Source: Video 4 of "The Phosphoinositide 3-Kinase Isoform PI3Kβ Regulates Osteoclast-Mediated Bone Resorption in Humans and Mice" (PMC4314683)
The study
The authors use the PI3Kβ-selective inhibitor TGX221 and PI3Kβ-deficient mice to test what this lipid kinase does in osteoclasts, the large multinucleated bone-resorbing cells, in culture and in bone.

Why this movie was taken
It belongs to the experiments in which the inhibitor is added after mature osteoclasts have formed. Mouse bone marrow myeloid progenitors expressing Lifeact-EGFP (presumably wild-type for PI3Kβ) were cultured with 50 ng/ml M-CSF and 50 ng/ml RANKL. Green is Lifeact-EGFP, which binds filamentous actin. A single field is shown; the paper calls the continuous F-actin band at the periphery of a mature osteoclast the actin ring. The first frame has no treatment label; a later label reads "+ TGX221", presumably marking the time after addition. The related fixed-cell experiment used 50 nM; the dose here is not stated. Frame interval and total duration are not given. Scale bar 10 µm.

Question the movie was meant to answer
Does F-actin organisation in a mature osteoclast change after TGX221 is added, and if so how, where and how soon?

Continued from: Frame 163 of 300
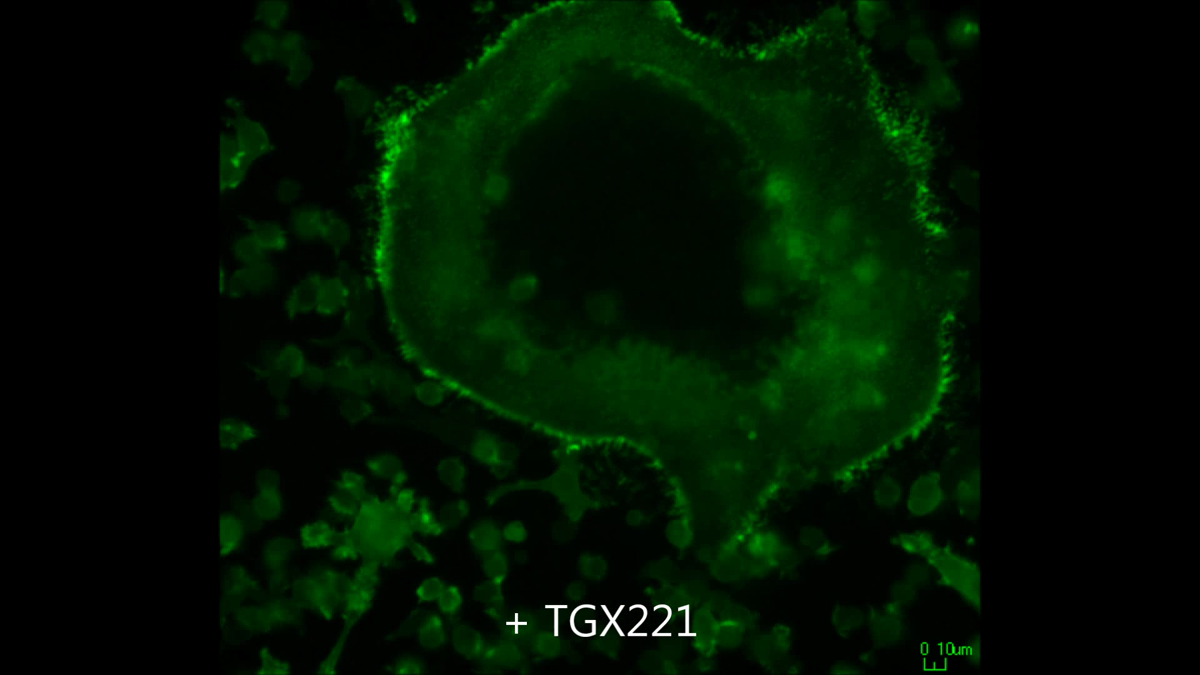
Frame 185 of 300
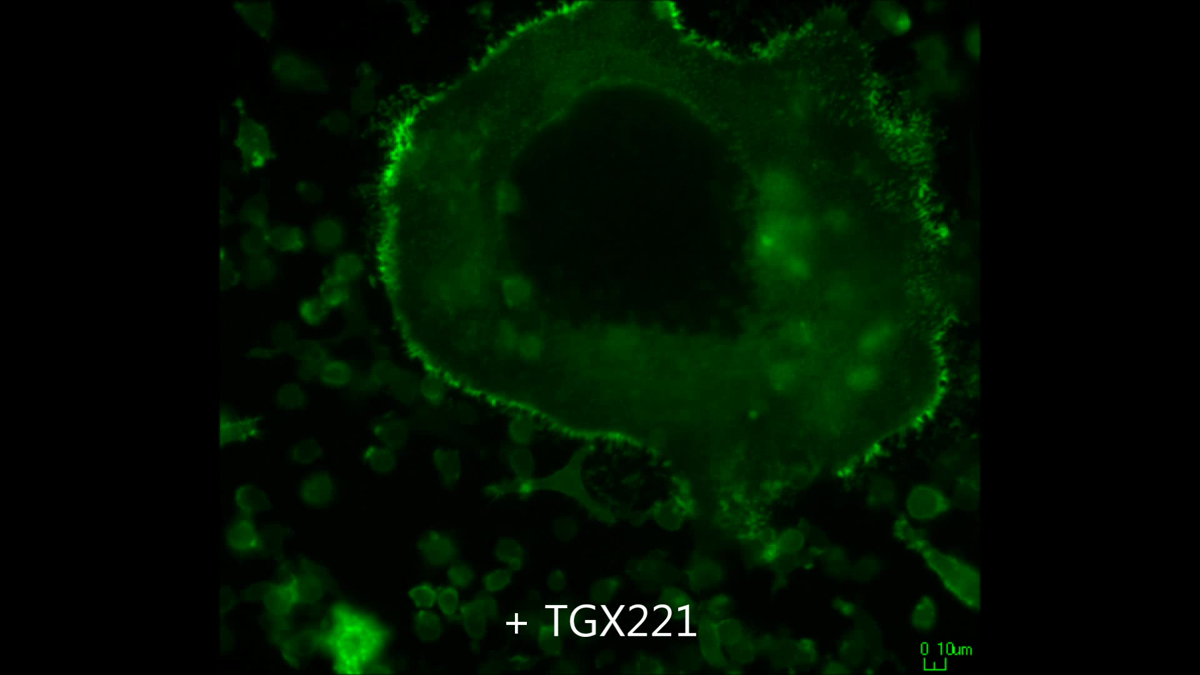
The compact neighbour abruptly loses its hold at the lobed front and recoils toward its tail. Its rounded lobes persist until about frame 178, fewer or smaller by frame 181, and by frame 185 the body has moved roughly 50 µm, most of it in the last few frames, into a dense, bright mass. The speed suggests that front adhesions failed while the tail stayed anchored, letting stored tension and probably myosin contraction pull the body back. Brightening may reflect compaction concentrating Lifeact-EGFP rather than new F-actin. The large belt-less neighbour in the study's vehicle movie does not recoil like this, but one cell per condition cannot assign the event to PI3Kβ loss.

The osteoclast does not snap back. Its dark centre shrinks by another 10–25 µm across; the arc along the upper inner margin travels inward with the collar. On the margin farthest from the neighbour, the gap in the edge row fills with fine puncta, and more appear behind the neighbouring edge from about frame 174, so discrete actin structures are assembling despite the inhibitor. The lower corner gives way instead: its stalk fades and draws up, leaving scattered puncta that may be remnants or new adhesions.

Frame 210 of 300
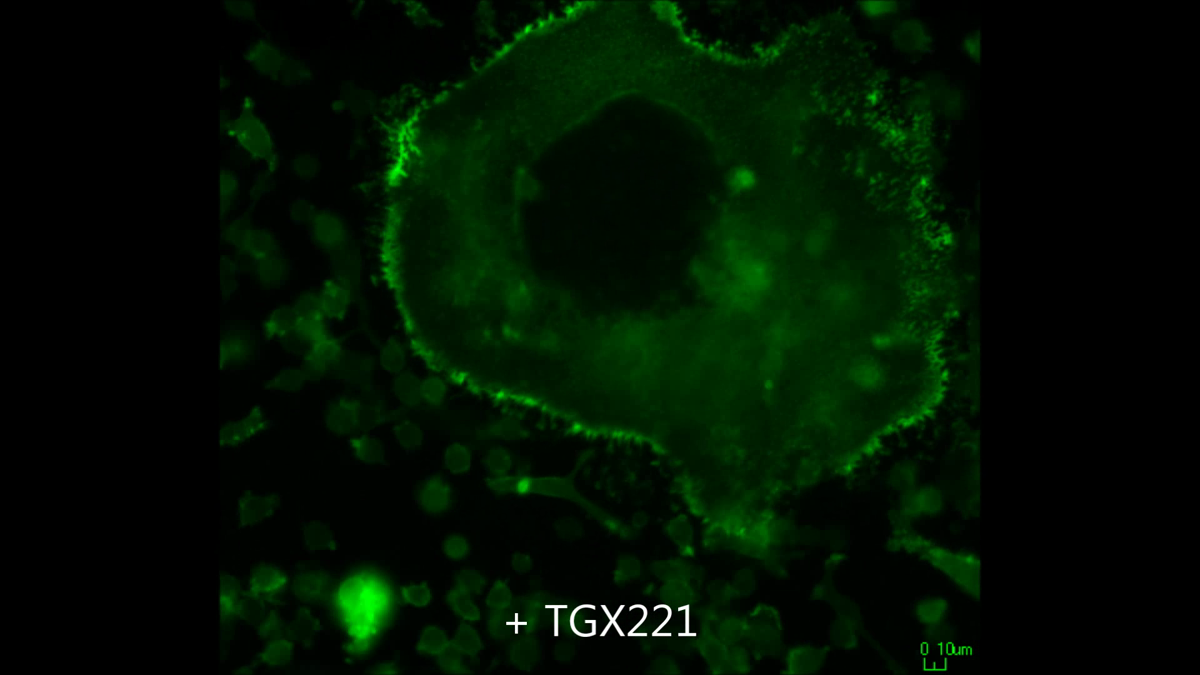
The osteoclast keeps drawing its collar inward, so its dark centre shrinks by another 25 µm or so in one direction and about 15 µm in the other. The margin bearing the blurry rounded bodies advances most, and they travel with it. They are therefore probably thick cytoplasm, or small cells carried on it. The arc on the upper inner margin persists but still rebuilds no belt.

Edge actin now organises differently on the two sides. The upper shoulder nearer the neighbour carries bright, branched bristles, probably clustered adhesions and retraction fibres under tension. On the opposite shoulder and the margin below it, the single row of puncta has become a field of discrete dots reaching well behind the edge, and the former gap is densely filled. The dots could be podosomes assembling in clusters rather than a belt, or small matrix adhesions; Lifeact-EGFP alone cannot tell. The lower corner stops giving way and keeps a punctate foothold.

The recoiled neighbour slips partly out of view, then returns by frame 206 and is a blurred, rounded body with a short tapered tail by frame 210. It has probably lifted largely off the dish; whether it is detaching or dying is unclear.

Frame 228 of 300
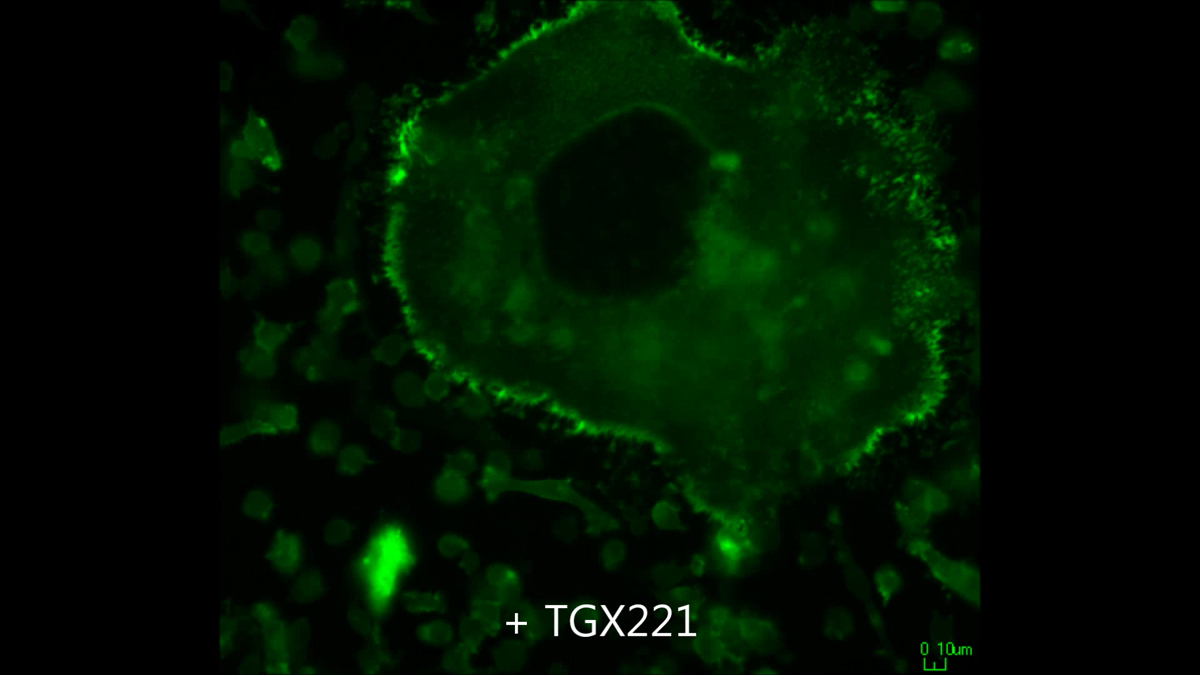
The osteoclast keeps drawing its collar in around the dark centre, which loses roughly another 10–15 µm in each direction, while most of its outer edge still holds. The collar's ragged lower margin becomes a smooth, rounded contour continuous with the upper arc. This suggests a tensioned inner boundary, perhaps a contractile actin rim or a folded edge of thick cytoplasm, rather than podosomes reassembling into a belt.

Anchorage becomes more uneven. At the upper shoulder nearer the neighbour, the branched bristles partly collapse into a compact bright spot beside a small gap from about frame 219, whereas on the opposite margin the field of discrete puncta reaches farther behind the edge. The lower corner fades along its sides, leaving a narrow foothold with a bright knot at its tip, possibly condensed adhesion actin or an overlying small cell.

The recoiled neighbour changes from rounded to elongated by frame 216 and shifts about 20 µm toward the osteoclast. It could be active or passively tilting, so death remains unproven. Nearby precursors still move and change shape, arguing against general arrest of actin dynamics.

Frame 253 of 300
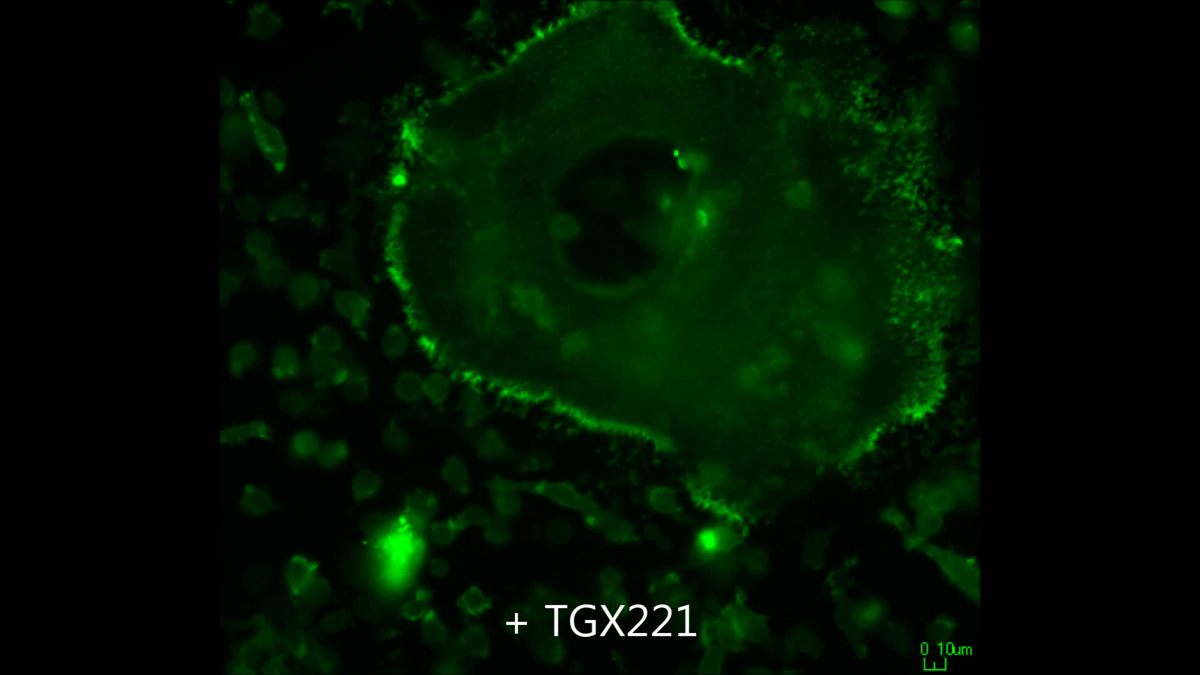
The osteoclast keeps advancing its collar while most of its edge stays anchored, so the dark centre loses roughly another 15–25 µm across. The smooth rim now runs around most of that opening, which fits a tensioned boundary or folded cytoplasm; no belt returns at the periphery. A compact bright spot appears on the rim by frame 241 and persists, and others brighten nearby by frame 253. They may be actin foci or small adherent bodies. A rounded body now projects into the opening, either a small cell or a thick region.

Along the margin farthest from the recoiled neighbour, discrete actin puncta multiply inward from the edge into a band a few tens of micrometres deep. They stay scattered rather than lining up, so actin assembly continues without belt packing.

At the lower corner, the bright knot becomes round and separates from the punctate tip between frames 249 and 253. It is therefore more likely a small cell or shed fragment than condensed adhesion actin within the osteoclast.

The recoiled neighbour loses its tapered tail by frame 253 and blurs at that end, while sharp puncta emerge from about frame 241 at the end nearer the osteoclast. It has probably shifted its contact with the dish to that end, although blebbing is possible.

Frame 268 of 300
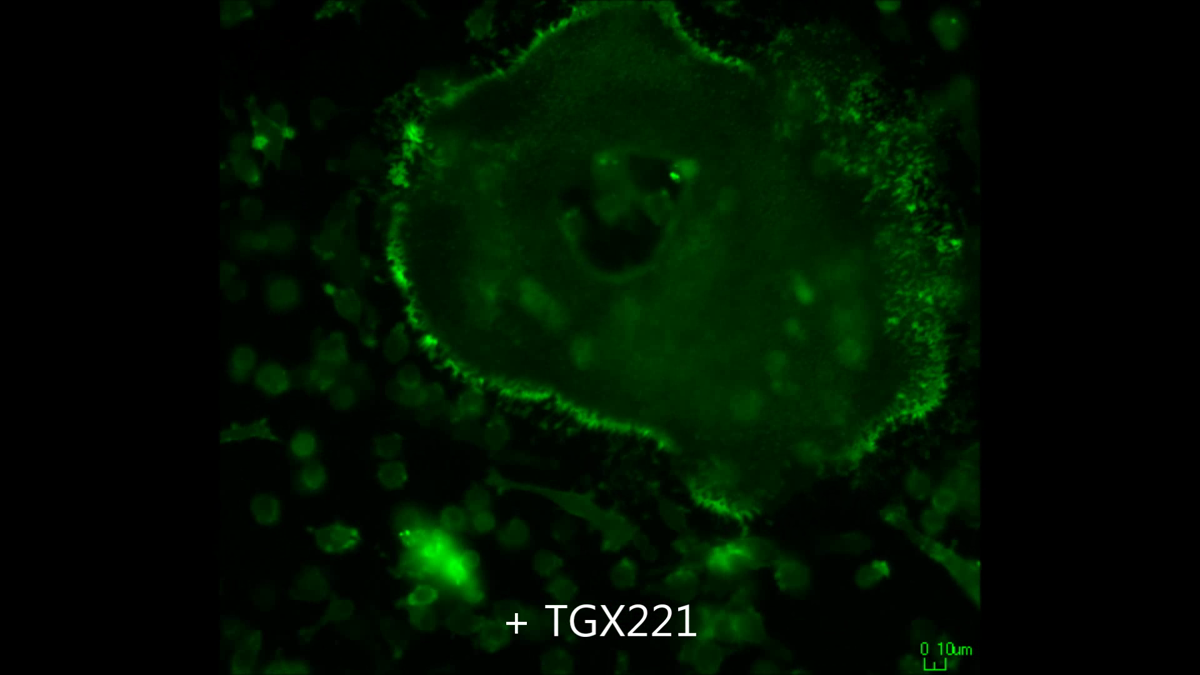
The osteoclast continues to close its collar over an outer edge that barely moves. The dark centre loses roughly another 10–15 µm across, and its lower rim stays smooth, consistent with steady inward tension. One bright focus travels inward with the rim, while the others noted at frame 253 are gone by frame 258 and formed no podosome cluster. Rounded bodies now crowd the upper part of the opening, changing shape and position between images. At least some are therefore probably small motile cells on or under the osteoclast, so the opening's shrinkage partly reflects their overlap.

At the upper shoulder nearer the recoiled neighbour, the compact spot breaks into a small group of puncta while the gap beside it stays open, so edge adhesions still remodel locally. The broad field of puncta on the opposite margin persists at similar density. The knot beyond the lower corner flattens into an irregular shape, further favouring a separate small cell.

The recoiled neighbour swings about its punctate end between frames 263 and 265, supporting attachment there with the rest mostly lifted. The swing may be passive and does not settle whether the cell is dying.

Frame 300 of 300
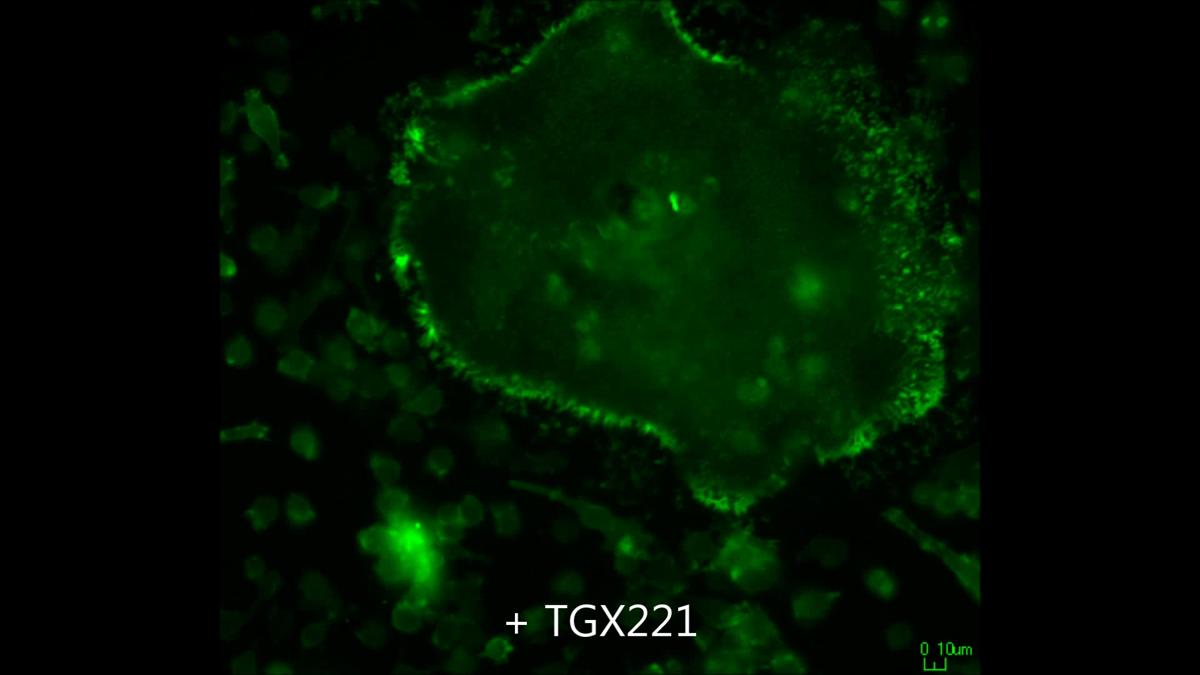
The osteoclast ends with its collar almost closed and no peripheral belt rebuilt. The dark centre falls from about 45 µm to roughly 10 µm across, and its smooth rim is lost by frame 300. Inward-moving cytoplasm probably meets there, although overlapping small cells help obscure it. The bright focus becomes a short rod, perhaps bundled actin, but seeds no podosome cluster.

The outer edge mostly holds, with bristles and clusters on the side nearer the recoiled neighbour. On the far margin the field of discrete puncta deepens again, and the lower corner broadens into a rounded, punctate lobe. Over the whole movie, the compact belt spreads first, edge retraction follows, and scattered actin dots later accumulate behind the far edge. In other osteoclasts, podosomes progress from clusters to rings to a belt (PMC5979552), so this cell may have slipped back toward a cluster-like state. This fits PI3Kβ organising podosomes more than permitting actin assembly. In the study's vehicle movie the osteoclast keeps its ring to the last frame; with one cell per condition and no clock, isoform specificity and delay remain unproven.

Around the recoiled neighbour, small cells gather: one joins its flank by frame 284 and others line up at its punctate end. They may be adhering to it or clearing it.

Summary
A mature osteoclast grips its substrate through podosomes, short-lived actin-based adhesions. In other work, constant podosome replacement sustains a peripheral belt and integrin signalling helps position it. Here Lifeact-EGFP shows a cell about 300 µm across with one compact ring, partly resolved into probable podosome cores, that stays closed before addition despite local remodelling. The "+ TGX221" card appears at frame 23, and the ring is still continuous at frame 27. From about frame 30 the belt loosens, becoming a granular band up to 20–30 µm wide by frame 45; the concave flank follows by frames 55–59. By frame 84 F-actin is split between edge puncta or spikes and an inward-moving inner band; a strand beside the lower corner re-condenses at frames 73–109 but does not last. Edge retraction follows, most clearly at frames 84–117, while the inner band becomes a hazy collar that nearly closes the dark centre by frame 300. From about frame 174, discrete actin puncta accumulate behind the far margin, yet no compact belt returns. In the study's vehicle movie the ring stays closed to the last frame. PI3Kβ probably helps keep podosomes packed and anchored at the periphery.

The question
F-actin organisation clearly changes after TGX221, and the vehicle movie shows that adding liquid and imaging do not cause this: over the same number of frames the vehicle ring stays narrow, broadening only locally and temporarily. With TGX221 the ring, still continuous at frame 27, loosens from frame 30, first along the lower arc and upper shoulders, and is widely dispersed by frame 45; the concave flank resists until frames 55–59. Actin then separates into edge puncta and a broad inner collar (frames 84–138). Each image is held for three or four frames, so loosening starts by the second image after the card, but real time is unknown because the interval and any gap at addition are not given. One large osteoclast was followed per condition and the dose is unstated, so the drug effect is well supported but its dependence on PI3Kβ itself is not shown here.

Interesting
First, actin puncta are not only retained but added. Behind the margin farthest from the neighbour, their number rises roughly fourfold between frames 163 and 300, and a gap in the edge row is refilled. In other osteoclasts podosomes progress from clusters to rings to a belt (PMC5979552), so the cell may have fallen back to a cluster-like state. The increase is clear; the identity is a guess. Imaging vinculin or paxillin with the podosome markers cortactin and Tks5, followed by inhibitor washout, would test it.

Second, the collar closes inward faster than the edge moves, with a smooth rim at frames 228–268, while the flank edge retracts and the far shoulder pushes outward by several micrometres at about frames 113–170. This could be actomyosin tension or folding cytoplasm; confidence in a contractile rim is low. Myosin-light-chain imaging, a membrane marker with z-stacks, and blebbistatin or laser cutting would separate them.

Third, the neighbour recoils by frame 185, and small cells gather on it by frame 300. Adhesion failure is likely, while death and clearance are speculative. No such recoil occurs in the vehicle movie, but in another movie of the study, whose treatment is unlabelled, osteoclasts also collapse late into bright masses, so it may not depend on the drug. Annexin V with a viability dye and counts over many treated, vehicle and PI3Kβ-deficient cells would test this.

